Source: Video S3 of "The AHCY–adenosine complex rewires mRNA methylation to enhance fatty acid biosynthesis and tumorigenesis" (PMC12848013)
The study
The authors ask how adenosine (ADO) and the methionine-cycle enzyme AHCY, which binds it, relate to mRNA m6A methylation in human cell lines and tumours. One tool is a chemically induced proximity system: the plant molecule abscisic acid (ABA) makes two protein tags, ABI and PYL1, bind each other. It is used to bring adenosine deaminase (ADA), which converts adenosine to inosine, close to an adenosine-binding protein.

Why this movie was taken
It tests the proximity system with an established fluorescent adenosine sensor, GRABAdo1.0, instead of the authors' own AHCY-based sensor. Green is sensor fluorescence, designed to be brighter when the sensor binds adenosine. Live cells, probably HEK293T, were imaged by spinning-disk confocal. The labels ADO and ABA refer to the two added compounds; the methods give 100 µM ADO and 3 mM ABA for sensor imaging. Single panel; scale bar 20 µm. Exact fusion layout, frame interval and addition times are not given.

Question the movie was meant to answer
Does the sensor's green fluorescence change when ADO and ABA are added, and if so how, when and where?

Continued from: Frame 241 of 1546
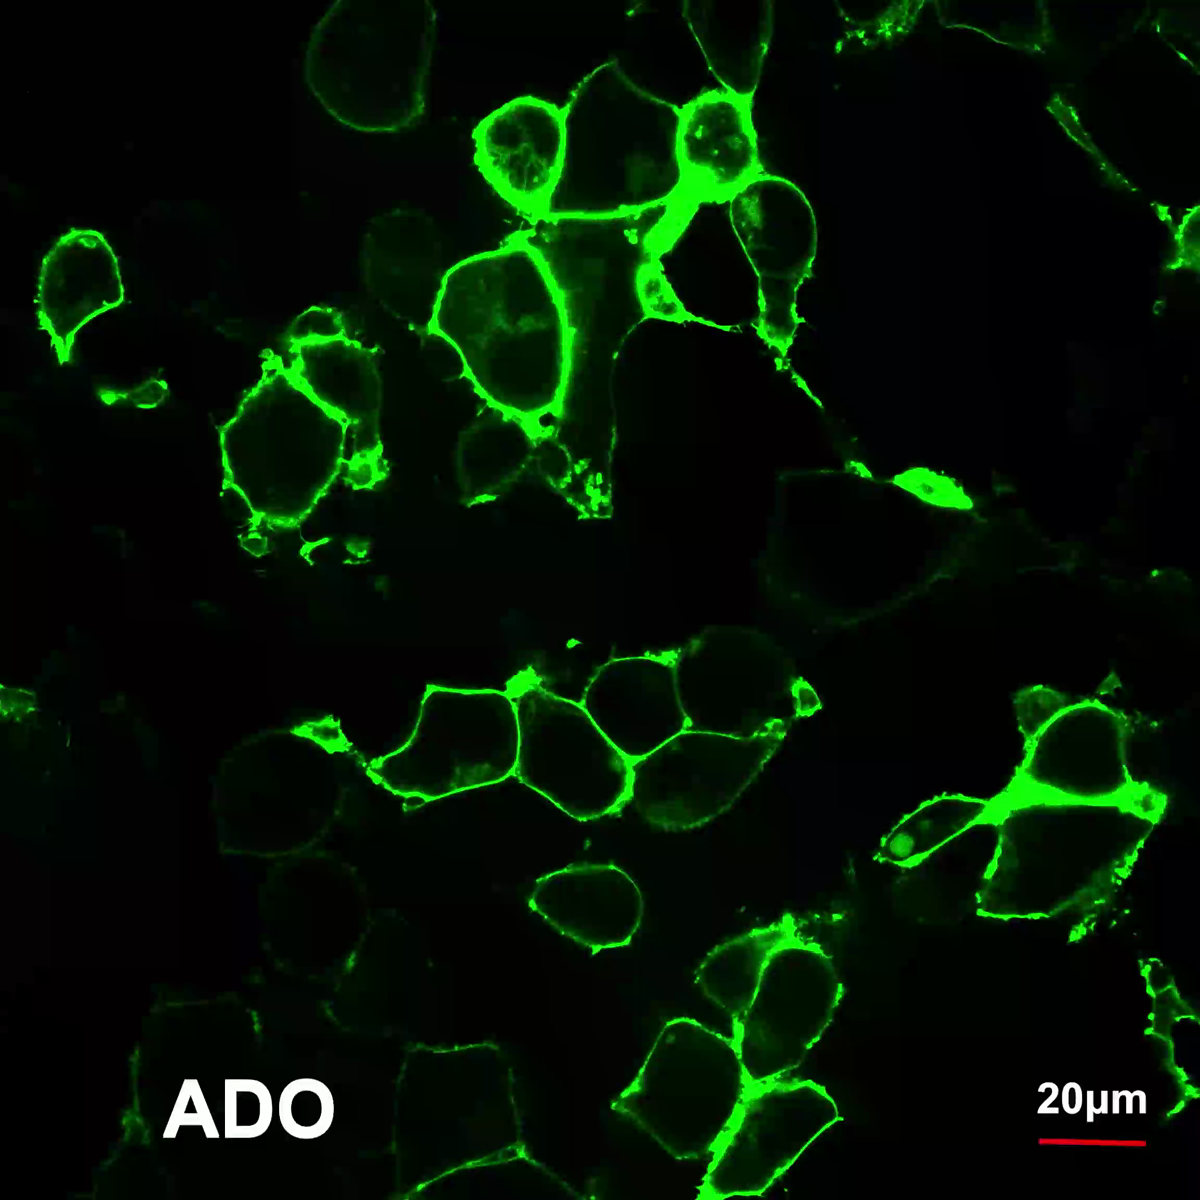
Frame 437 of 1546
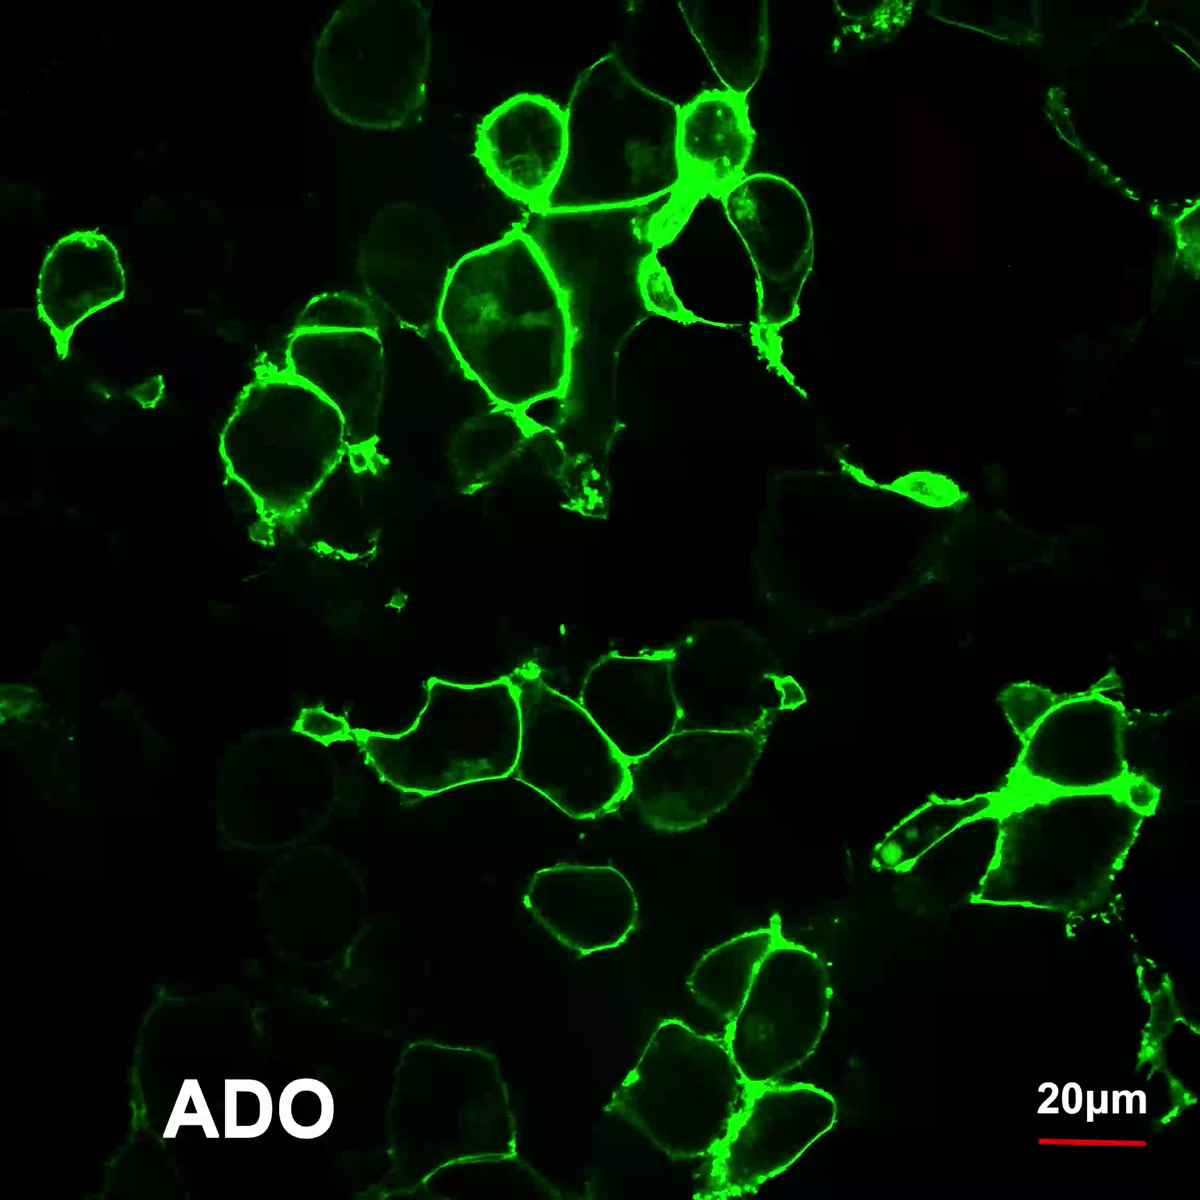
The cells stay adenosine-loaded, and GRABAdo1.0 still marks plasma-membrane rims and contacts far above rest, with ABA not yet labelled. The faintest outlines dim slightly and some of the thickest contacts narrow. This slow, uneven loss fits changing section or bleaching better than ligand release, and gives the pre-ABA drift to compare against.

The cell edges keep remodelling. Above the left-hand pair, the small rounded outline becomes a smooth cap over a straight membrane contact, while the fragments below join into a curved strip. Those fragments were therefore probably parts of one membrane, not a process breaking up as I suggested. The ragged edge in the right-hand cluster also smooths, so that fringe was temporary or left the section.

The elongated cell there now holds several round spots instead of one, possibly vesicles carrying sensor. Meanwhile strands inside the upper round cell fade, and most cells gain no spots, so general internalisation remains unsupported.

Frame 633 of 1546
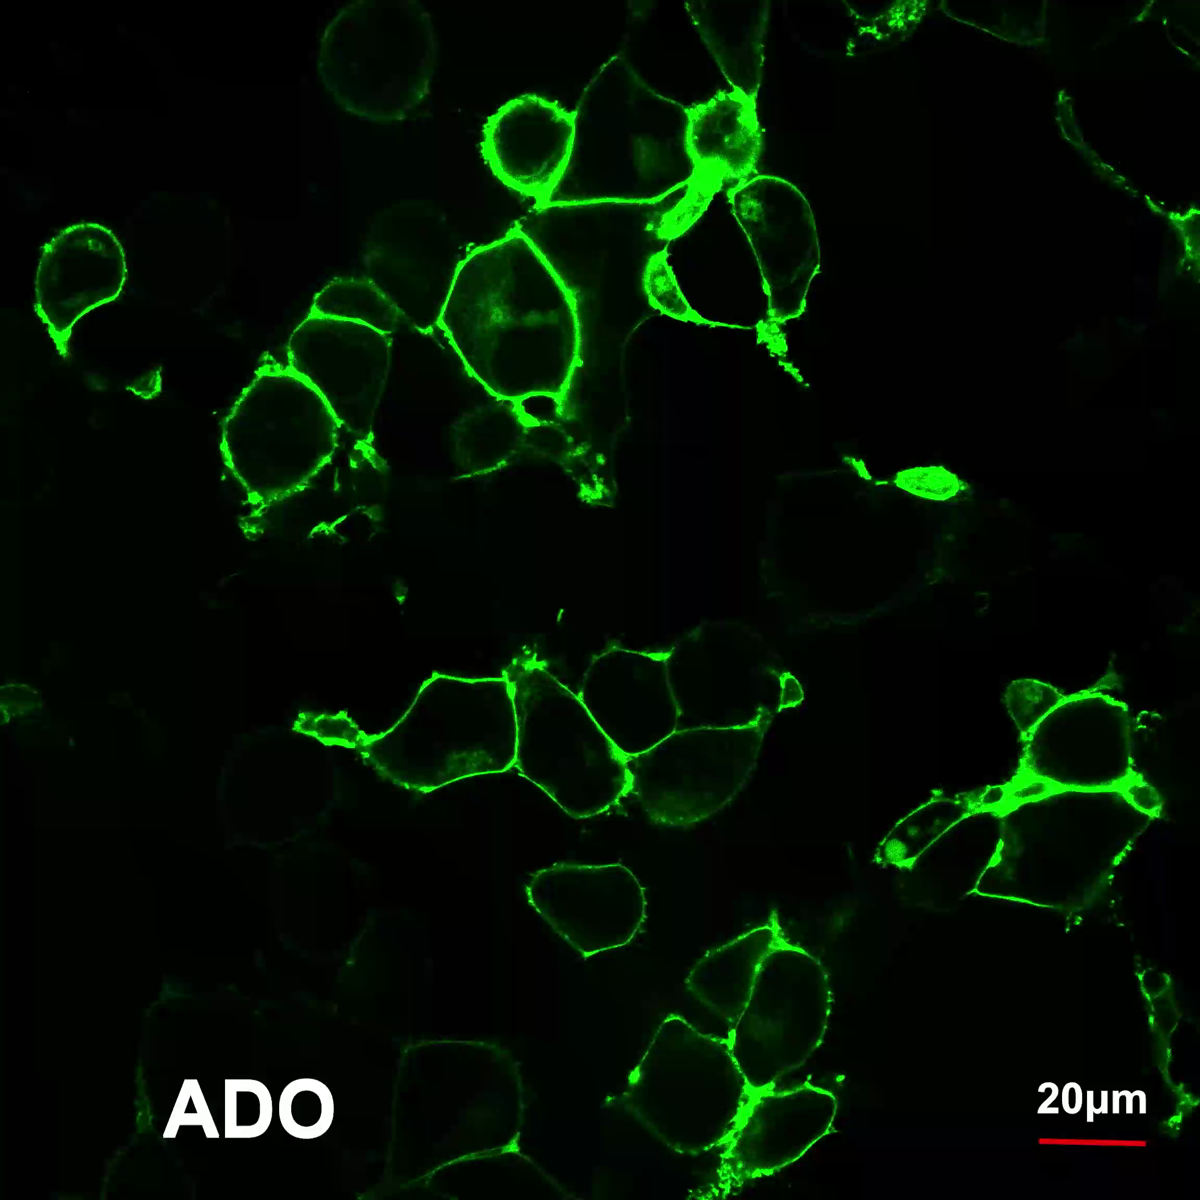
The receptor-based sensor stays largely adenosine-bound: GRABAdo1.0 still marks strong rims and contacts well above rest, with ABA not yet labelled. Yet most cells lose signal together and gradually, about a fifth over this interval, while a few clipped profiles seem to hold. Bleaching is the simplest explanation for so slow and shared a loss, with a drifting section added; desensitisation or slow loss of surface sensor is not excluded. A shared decline therefore does not by itself point to ADA; after ABA it would have to be clearly faster than this.

Dimming also resolves some contacts. In the right-hand cluster, the solid bright junction separates into membranes around small dark spaces. Some of its earlier thickness was therefore probably clipped or out-of-focus signal, though the cells could also be loosening. Below the large polygonal cell in the upper cluster, a membrane-bounded gap rounds up, suggesting local remodelling.

The elongated cell keeps its internal spots, but the upper round cell's interior clears almost completely. Sensor is thus not visibly accumulating inside cells generally.

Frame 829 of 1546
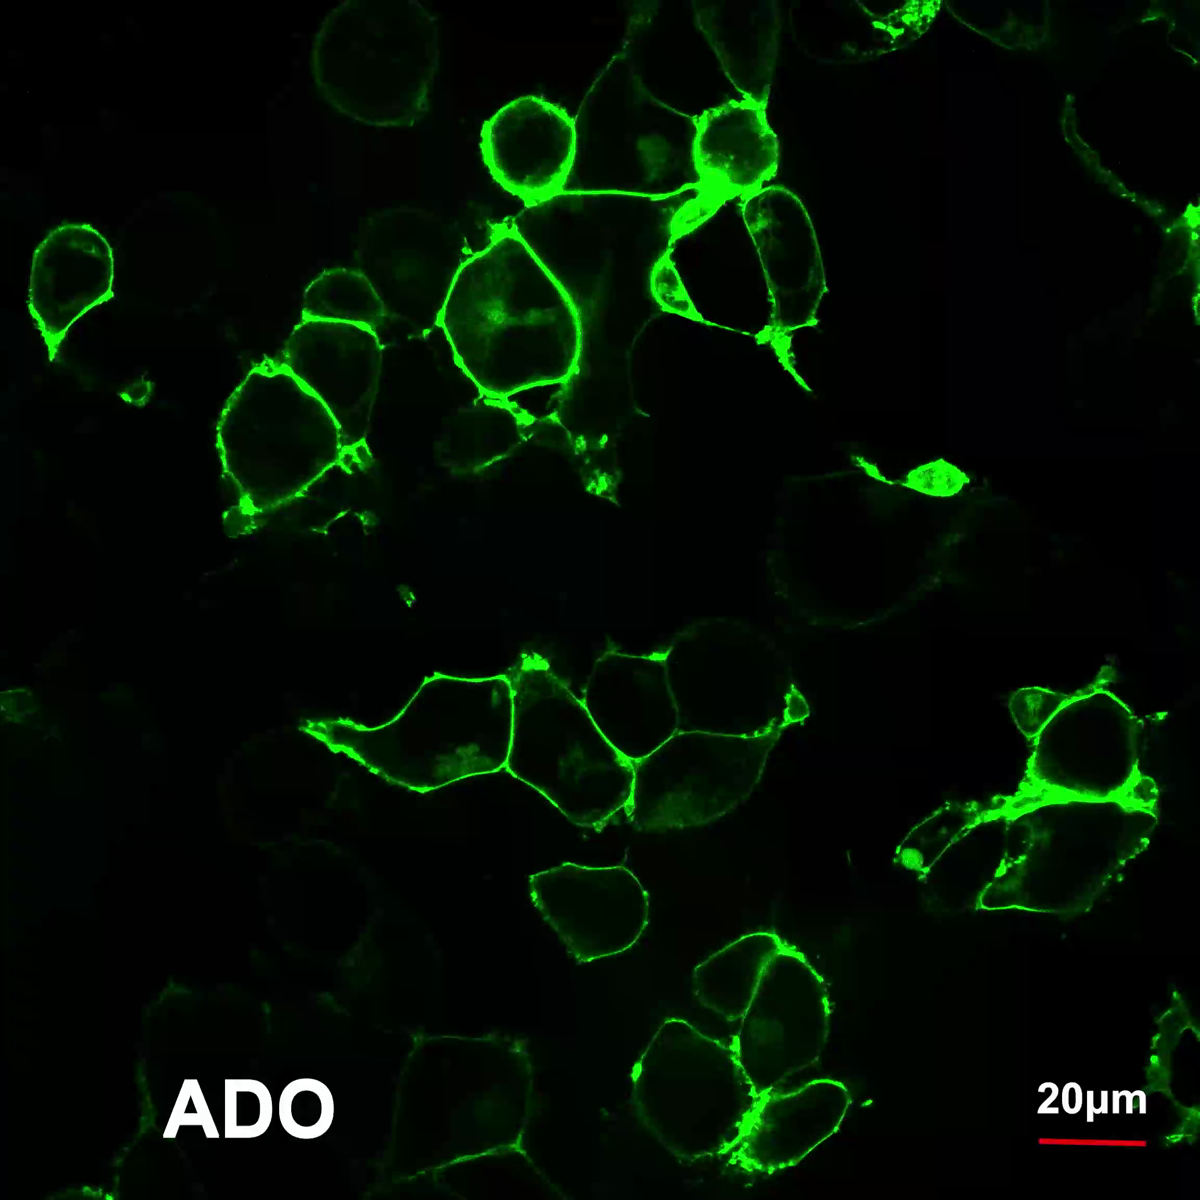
The cells remain adenosine-loaded: GRABAdo1.0 still holds rims and contacts far above rest, and ABA is still not labelled. The slow loss continues at first, then near frame 721 almost all cells brighten by roughly a tenth in one image, while staying in place, before fading slowly again. Nothing was added according to the labels, and internal patches brighten along with the rims, so a refocus or a change in illumination is likelier than more adenosine binding. The interval ends almost where it began, which again argues against rapid adenosine clearance, but it shows that shared changes of about a tenth can arise without ABA.

The cells keep reshaping their edges. The beaded fringe below the upper cluster gathers into a straight, pointed process, and the tapering cell's broad, hollow tip narrows to a point. Actin-driven remodelling probably contributes, alongside a changing optical section. The rounded gap beneath the large polygonal cell flattens and breaks up, and the right-hand cluster's junction looks more solid again, so my suggestion that those cells were loosening is not supported.

The polygonal cell keeps a diffuse internal patch and bar, probably sensor in Golgi or ER on its way to the surface. The elongated cell now shows mainly one round spot, so its vesicles are not steadily accumulating.

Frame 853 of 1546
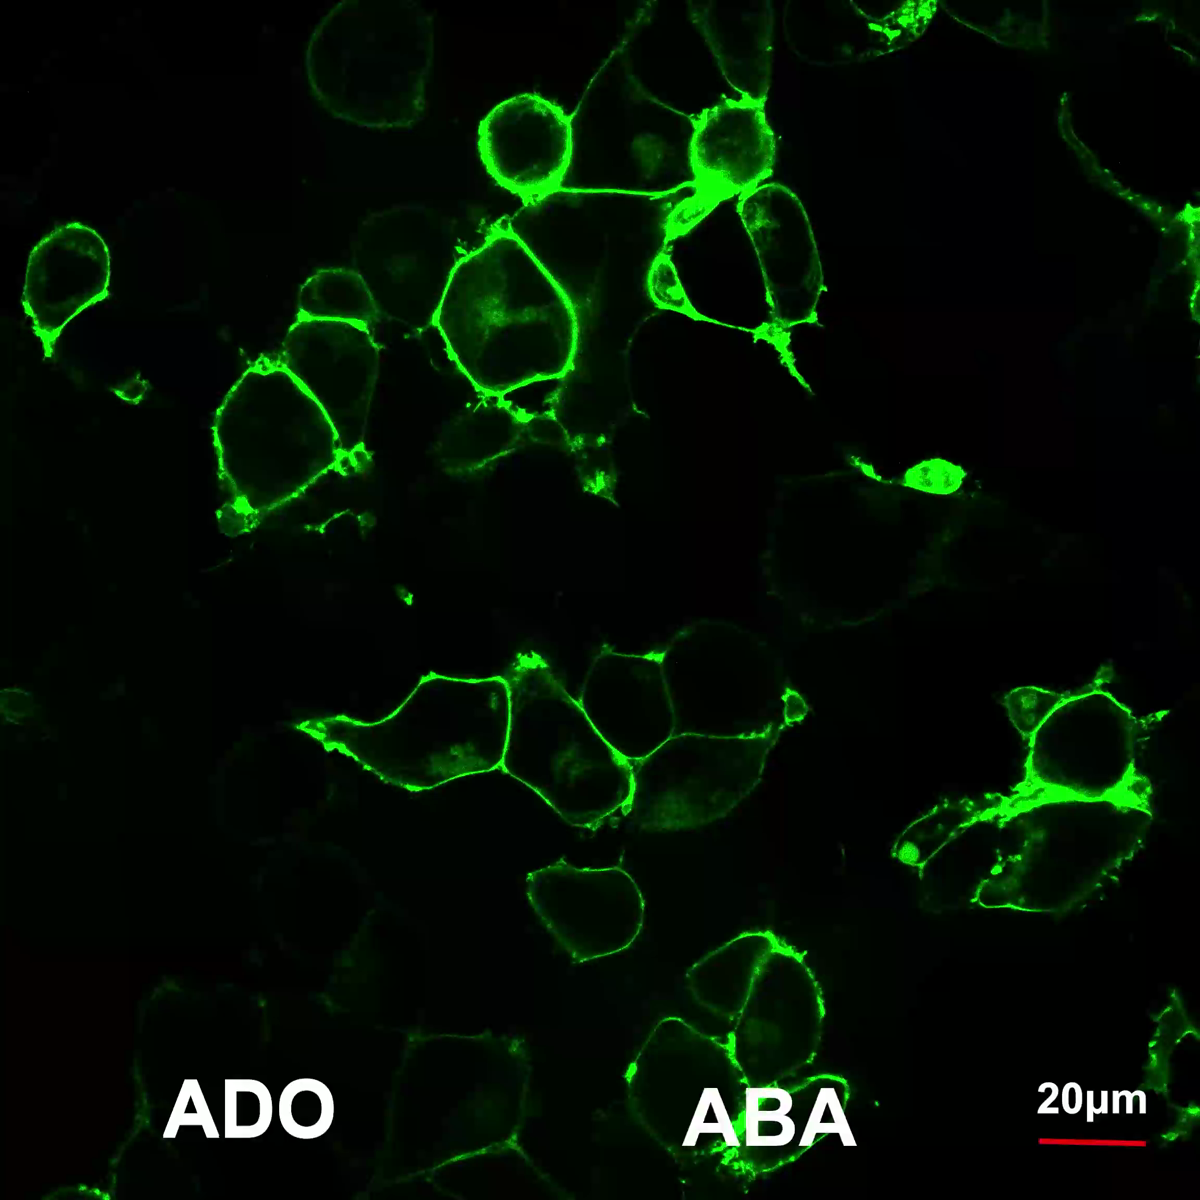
The cells cannot yet have shown a response to ABA: its label has just appeared over an image that was already on screen, so the picture still reports the adenosine-loaded state. GRABAdo1.0 rims and contacts hold their level in strong, moderate and weak expressors. The field shifted by well under a micrometre before the label, probably stage drift or handling rather than cell movement. In the right-hand cluster, the already beaded membrane between the lower cells breaks up further, a local change that says little about adenosine.

An immediate drop was not certain even if the system works. If the tags are cytosolic, ABA must first enter the cells and then join PYL1 to ABI; in other work this system takes effect in minutes (PMC8709788). ADA held there would also be separated by the membrane from the sensor's outward-facing pocket, and 100 µM adenosine outside could quickly replace whatever it removes. A lasting bright signal would therefore not by itself show that recruitment failed.

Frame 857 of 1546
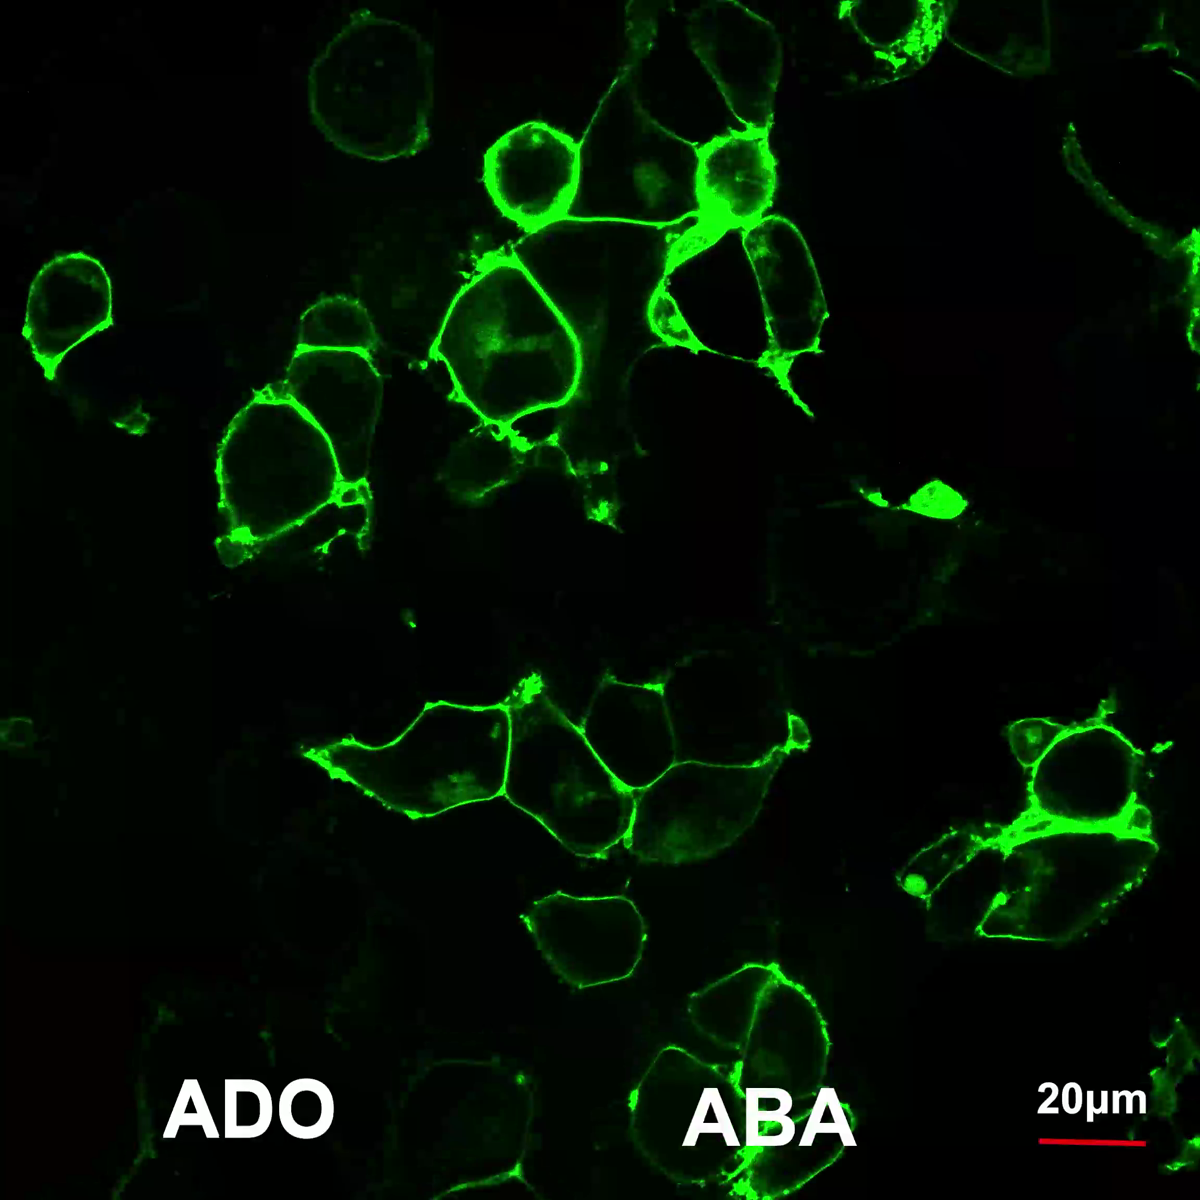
The cells keep GRABAdo1.0 in its adenosine-bound state, with no drop that could be credited to recruited ADA; most hold their level or brighten slightly. The whole field jumps by about 5 µm between one acquired image and the next, too uniformly for cell migration, so the dish was probably jolted, perhaps by the ABA addition itself. A similar jump came with the brightening after ADO.

The optical section changes too. The upper round cell's rim thickens and a spot appears inside it, and a weak cell at the upper left brightens, while the faint cell beside the large polygonal cell nearly vanishes. Ligand loss should not brighten some weak cells while erasing others, so these mixed changes argue for focus rather than adenosine removal.

Some membrane connections are clarified: the curved strip below the left-hand pair now joins their contact, so it may belong to one of those cells. In the right-hand cluster the lower half of the spotted membrane is a continuous line again, so that part had probably only left the section; its upper half is still missing. Pre- and post-ABA brightness now need comparison with caution.

